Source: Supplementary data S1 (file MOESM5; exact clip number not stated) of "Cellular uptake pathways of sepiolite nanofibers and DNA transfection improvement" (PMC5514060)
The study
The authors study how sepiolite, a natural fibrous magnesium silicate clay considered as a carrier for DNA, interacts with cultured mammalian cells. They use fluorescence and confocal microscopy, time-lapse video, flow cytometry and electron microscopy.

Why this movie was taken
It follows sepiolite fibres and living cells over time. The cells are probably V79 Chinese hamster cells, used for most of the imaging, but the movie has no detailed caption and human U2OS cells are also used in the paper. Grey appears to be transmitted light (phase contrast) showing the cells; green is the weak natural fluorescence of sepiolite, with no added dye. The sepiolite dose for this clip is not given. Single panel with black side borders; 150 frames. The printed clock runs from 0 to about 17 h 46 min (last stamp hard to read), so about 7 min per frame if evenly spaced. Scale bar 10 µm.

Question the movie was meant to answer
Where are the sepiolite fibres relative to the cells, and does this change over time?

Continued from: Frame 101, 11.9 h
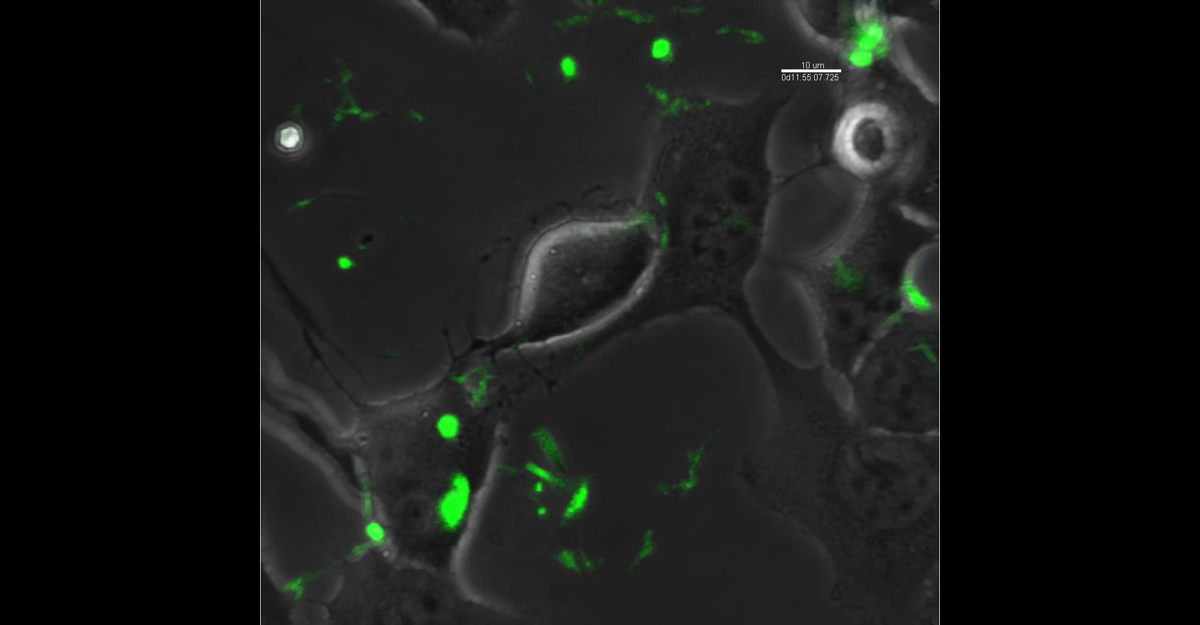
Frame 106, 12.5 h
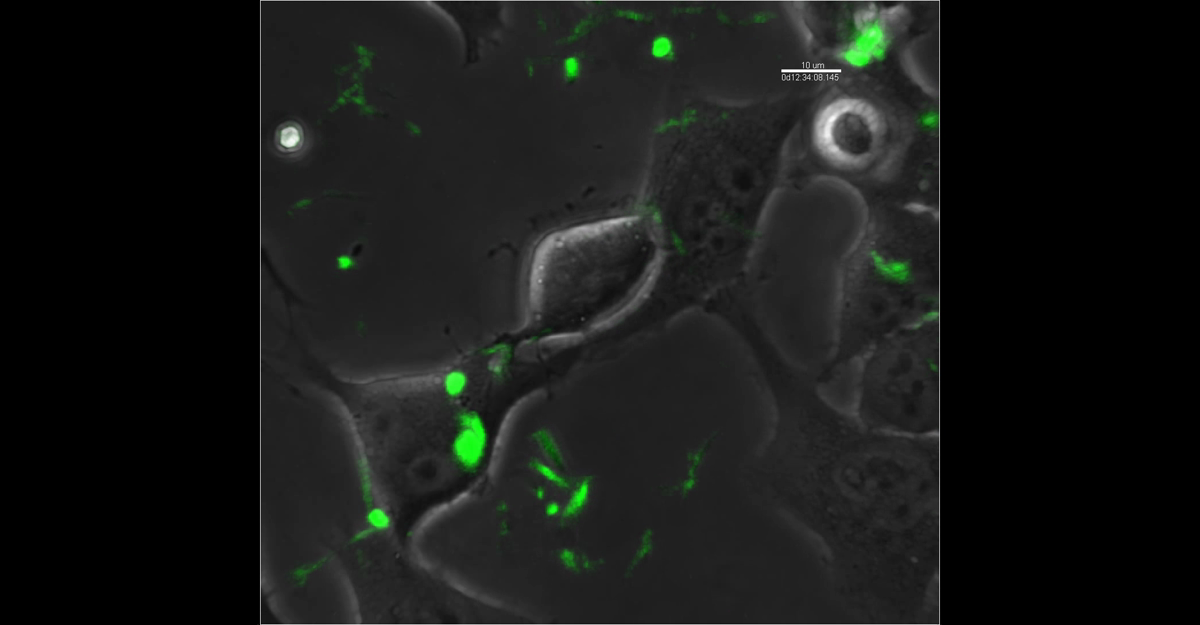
The neighbour is now pulling itself toward the bridge, reversing its earlier retreat. After little change until 12.0 h, its large bundle advances about 10 µm at roughly 0.3-0.4 µm/min; the smaller clump follows by about 7 µm and the nucleus by about 6 µm, so most of the motion is probably whole-body translocation. The border clump shifts only about 2 µm, as if still held near the lagging rear edge. That end tapers as open ground cuts in behind it, and a slender process along the rear disappears by 12.5 h, consistent with trailing adhesions releasing under actomyosin tension.

The migrating cell stays thick and lemon-shaped, without rounding further, which weakens early mitosis.

Beyond it, the tether dividing the gap is lost by 12.3 h. A dim aggregate over the far cell then moves away and sharpens, about 7 µm overall, fastest around the break, suggesting elastic recoil. The rounded cell remains undivided after over four hours. Bare-ground fibres mostly stay put; uptake remains unproven.

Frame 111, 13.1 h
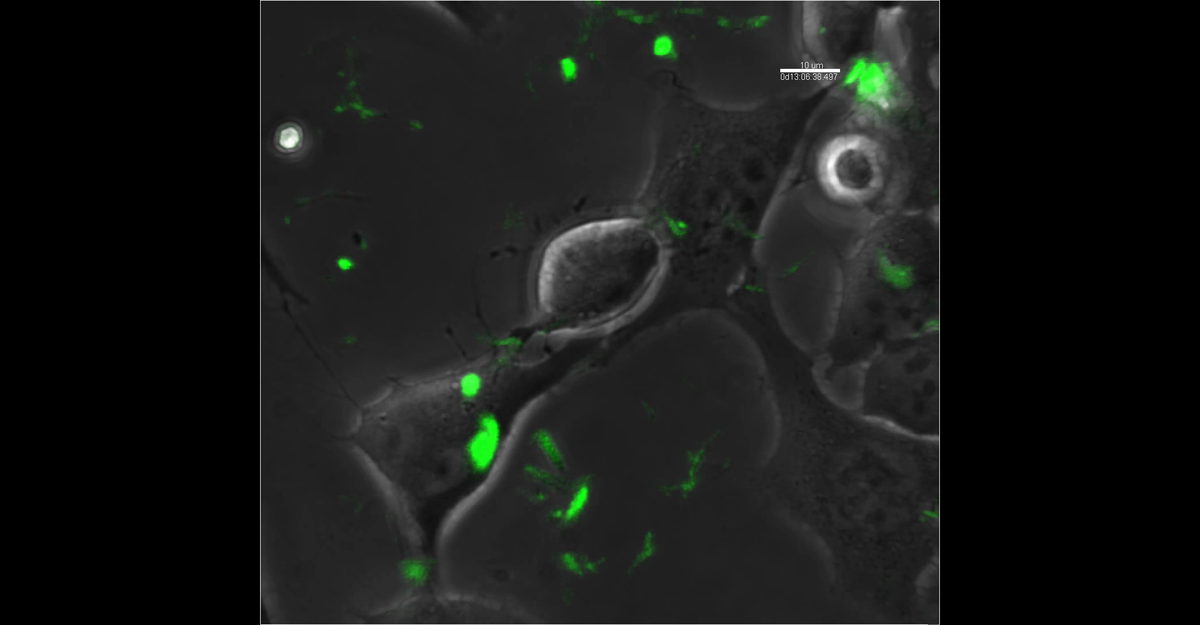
The neighbour is still advancing toward the bridge, but slowly: its two internal-looking deposits move together by about 2-3 µm, and its open-ground corner pulls in, leaving a thin retraction fibre. The border clump now goes the opposite way, about 11 µm in total and mostly after 12.9 h at roughly 0.6 µm/min, as the neighbour's tail narrows to a stalk and the cell behind withdraws. I called that clump held at the neighbour's rear edge; it more likely sits at the junction and is dragged by the retreating partner, perhaps on its surface.

The migrating cell loses its lemon-shaped corners and becomes a smooth oval, so it has rounded further after all. Detachment or early mitosis becomes plausible again, without visible chromosomes.

The rounded cell, undivided after about five hours, shifts about 6 µm toward the adjoining gap, where a thin sheet spreads from 12.8 h; that sheet could belong to it or to a cell beneath. The bright aggregate beside it follows after 13.0 h, suggesting a mechanical link. Bare-ground fibres stay mostly put; uptake remains unproven.

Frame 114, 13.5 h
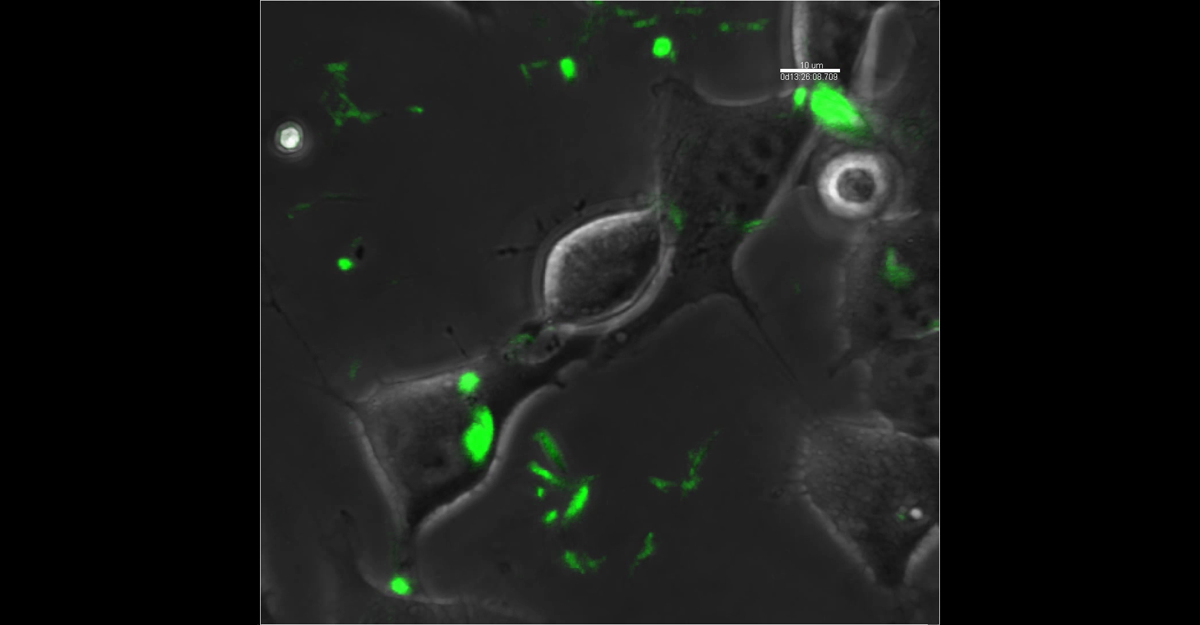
The cell beyond the junction is tearing free of the opposite cell, as actomyosin contraction appears to outpace adhesion. Their broad connection narrows to a stalk by 13.2 h and a hair-thin tether by 13.5 h. Meanwhile the departing cell pulls in its spread sheet, mostly between 13.2 and 13.4 h, leaving short retraction fibres and a thicker, rougher surface. The opposite cell keeps its other contacts, and its nucleus shifts a few micrometres away from the tether.

The large aggregate beside the rounded cell moves about 7-8 µm toward the opposite cell's corner as that cell shrinks, whereas the rounded cell moves only about 3 µm, so my suggested link between them is not rigid. The rounded cell is still undivided.

The migrating cell regains pointed ends, weakening early mitosis again and favouring tension between anchors. The border clump moves another 3 µm or so with the withdrawing partner's edge, supporting junctional dragging; the neighbour's own deposits shift only about 1-2 µm. Uptake remains unproven.

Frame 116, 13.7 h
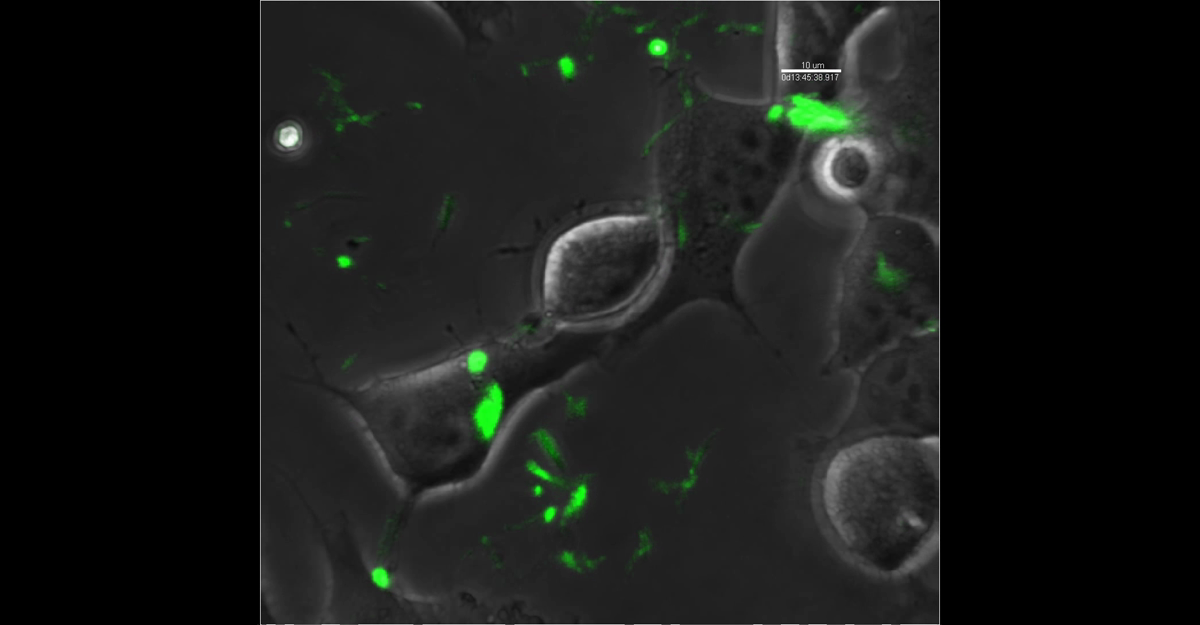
The cell that tore away from the opposite cell is now rounding up. Its jagged, rough margin smooths by 13.6 h, then it becomes a thick, bright-edged dome by 13.7 h, and the hair-thin tether is no longer traceable to it. I read the tearing as contraction outpacing adhesion; it now looks more like early mitotic rounding, when adhesions are dismantled and the cortex stiffens. No chromosomes are visible, so detachment remains possible.

The neighbour pulls itself toward the bridge again, mostly after 13.6 h. Both its deposits advance about 4 µm with the body, while its tail shortens by about 5 µm and draws out to a thin strand. The border clump moves about 3-4 µm the other way at the strand's far end, further evidence that the withdrawing partner holds it.

The large aggregate swings and slides about 4 µm farther over the opposite cell's corner. The long-rounded cell moves similarly but remains undivided. Fibres newly appearing in open ground probably settled from suspension; uptake remains unproven.

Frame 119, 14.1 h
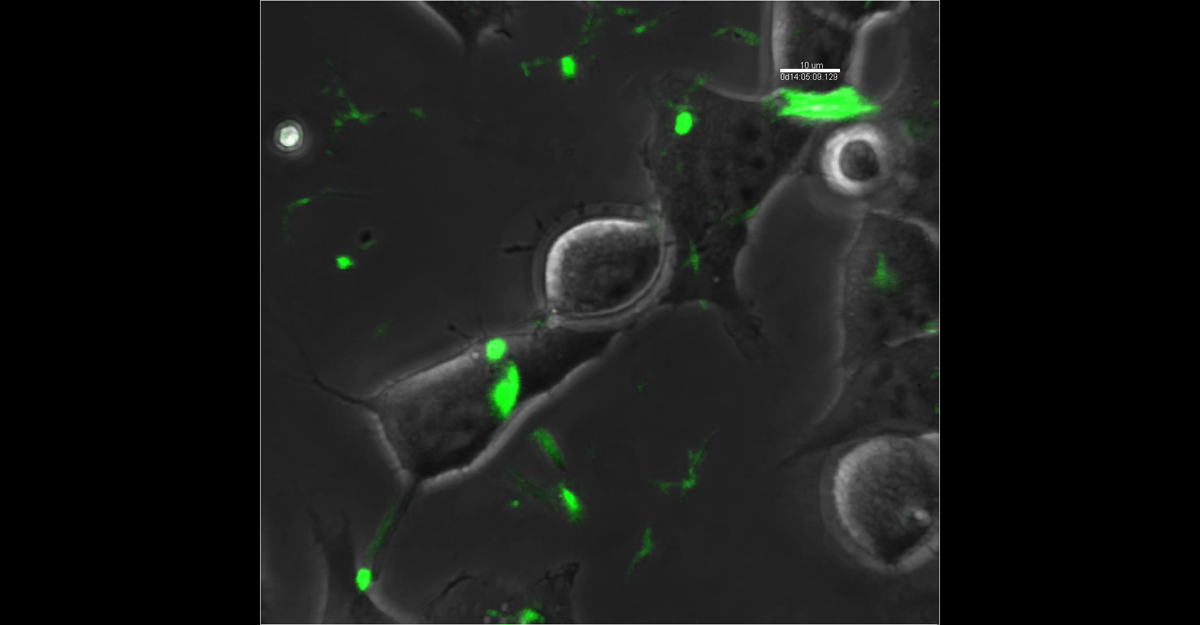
The opposite cell now captures its own clay. A bright clump that had lain almost still on open ground for nearly seven hours starts to move as soon as the cell's ruffled margin reaches it at about 13.8 h. It travels about 13 µm onto the cell by 14.0 h at roughly 1 µm/min, then slows sharply beside the nucleus. This repeats the earlier inward transport, only faster, and the long standstill followed by movement on contact makes drift an unlikely cause; retrograde actin flow is the better guess. The same cell pushes a short ragged process into the gap, while a far cell sends a pointed sheet toward it, probably occupying space vacated by the rounded cell, which has not divided.

Along the lower edge, another cell enters with a ruffled front. Loose fibres form an arc near it at 13.8-13.9 h, then a line, and end as a clump over it, suggesting gathering, although drift is possible. Several fibres I described as settled were therefore not firmly attached; others stay put.

The neighbour advances about 4 µm with both deposits while the border clump moves 3 µm away, stretching the strand between them. The large aggregate straightens into a long bundle across the opposite cell's corner. Uptake remains unproven.

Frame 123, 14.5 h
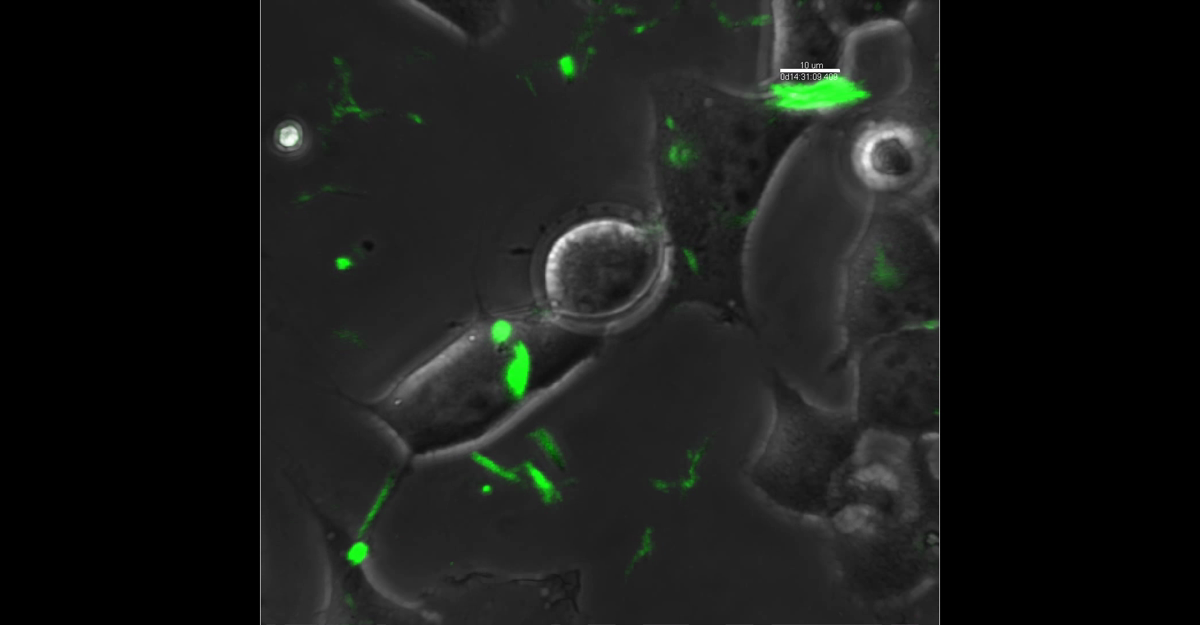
The cell that tore free and rounded up is now probably finishing mitosis. Its smooth dome breaks into lobes from 14.2 h, and by 14.4 h a thin, angular cell spreads on one side while a lumpy, blebbing mass remains on the other. This fits daughters re-adhering after cytokinesis, roughly half an hour after rounding. No chromosomes or cleavage furrow are resolved, so one cell re-spreading beside another remains possible. The older rounded cell moves about 5 µm away from the large bundle after 14.3 h, still undivided.

The opposite cell's clump had not quite stopped: it moves about 5 µm farther over the cell, then dims to a ragged patch after 14.3 h. It may have changed height or loosened; dimming alone does not show uptake.

The neighbour advances about 3-4 µm with both deposits. The border clump now follows by about 4 µm, along a strand that carries sepiolite signal, so this tether can pull it and the withdrawing partner no longer dominates. The clump over the lower cell is gone by 14.2 h, weakening my gathering interpretation.

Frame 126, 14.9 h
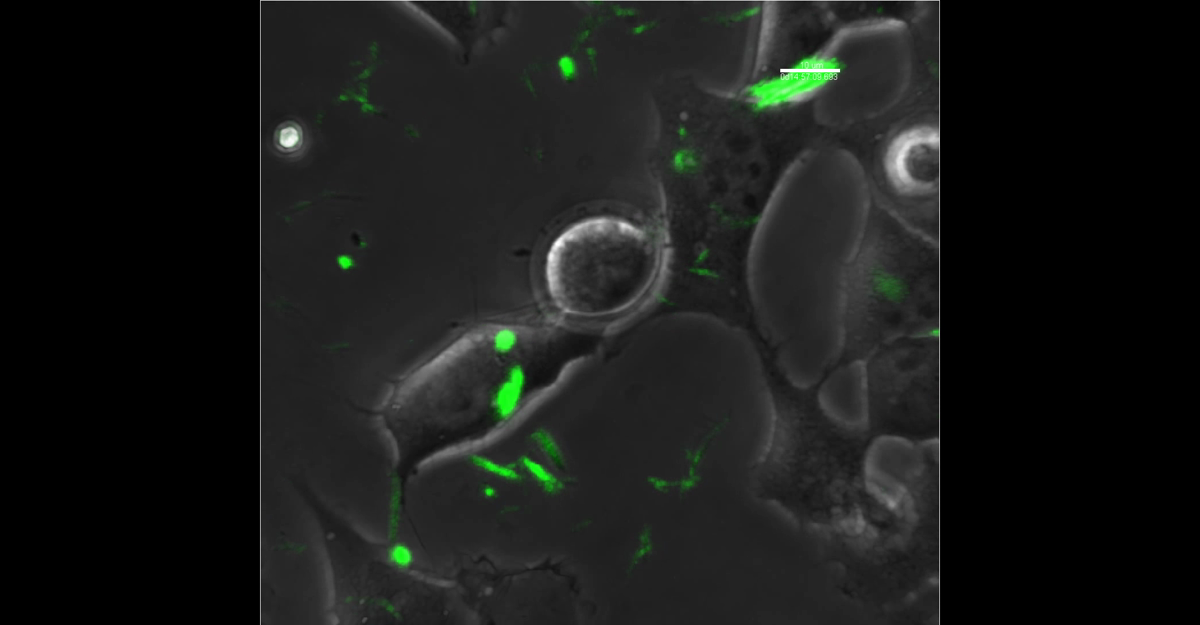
The cells beyond the junction are rebuilding contacts as the angular probable daughter spreads. A ragged process spans the old tether path by 14.7 h, and by 14.9 h a smooth-edged strap joins the opposite cell to the angular cell. The blebbing mass beside it stays lobed and phase-bright, so only one of the two products has clearly re-adhered. The elongated gap closes at its lower end; the large bundle tilts and shifts about 5 µm while the older rounded cell moves 5 µm the other way, still undivided.

The neighbour's bundle touches its clump at 14.6-14.7 h, then travels 3-4 µm toward the free margin within minutes, as if local flow moves each deposit separately. The border clump shifts about 7 µm as the partner's edge spreads beneath it, swinging and shortening the strand.

The migrating cell is now nearly spherical, so its earlier pointed ends did not rule out mitotic rounding, though it has not divided. The opposite cell's ragged clump briefly re-brightens, favouring height or tilt changes over loosening. Uptake remains unproven.

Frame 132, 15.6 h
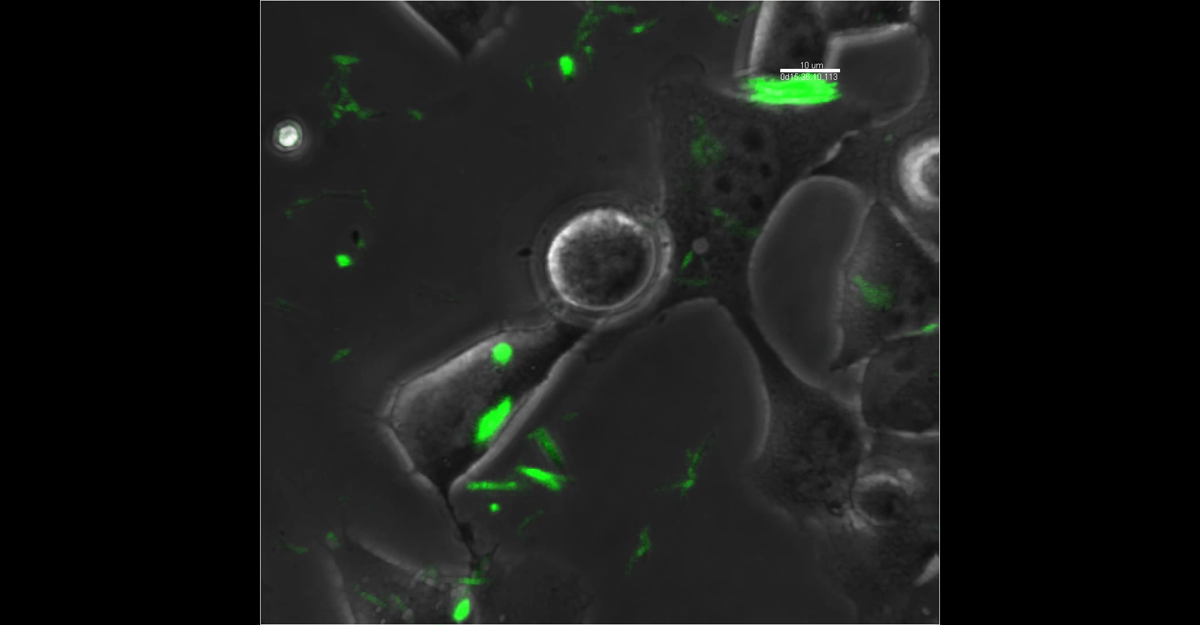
The partner cell is winning the tug for the border clump and appears to draw it onto its own body. Partner processes meet the strand from about 15.1 h, and the clump moves steadily away from the neighbour, about 14 µm in all and fastest (about 0.8 µm/min) between 15.05 and 15.2 h. The fibre on the strand follows, leaving the neighbour's tail as a stretched, sepiolite-poor thread. My conclusion that the partner no longer dominates was premature; rearward actin flow on its surface is the likely puller.

The neighbour's bundle shifts about 6 µm toward the tail, mostly before 15.3 h, while its clump moves only about 2 µm: again separate local flows.

Beyond the junction, both probable daughters are now taking shape. Nucleoli emerge in the angular cell, and the blebbing mass tidies into a compact, smooth-edged cell beside it, supporting post-mitotic recovery. The small triangular gap, still open at 15.5 h, is almost filled by 15.6 h. The large bundle pivots abruptly between 15.1 and 15.3 h.

The migrating cell stays spherical and undivided. Uptake remains unproven.

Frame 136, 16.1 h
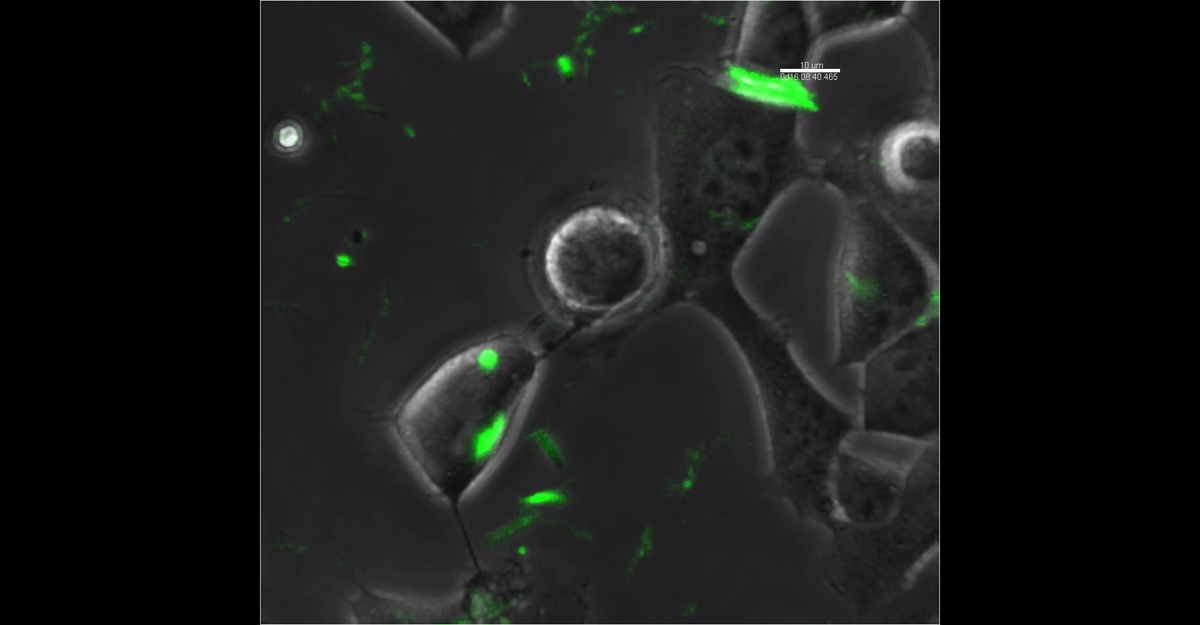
The neighbour is contracting to a compact body between two stretched tethers, as actomyosin tension probably outpaces adhesion at both ends. Its broad link to the spherical cell narrows to a thin strand, mainly between 15.9 and 16.0 h, while its tail thread pulls straight. This time both deposits shift together, about 2.5 µm toward the tail, as expected for movement with the cell body. The partner's clump edges farther away and leaves the field by 16.1 h, consistent with the partner hauling it off.

Beyond the junction, the opposite cell withdraws the margin beside the large bundle by roughly 8 µm, enlarging that gap and leaving only a narrow bridge to its partners. The bundle tilts and follows about 3 µm, mostly after 16.0 h, suggesting it is coupled to that edge. So the contact rebuilding I described has partly reversed. Dim fibres over this cell fade, which could be a height change.

Two bare-ground fibres beside the neighbour also shift, so some remain loose. Both rounded cells remain undivided, and uptake unproven.

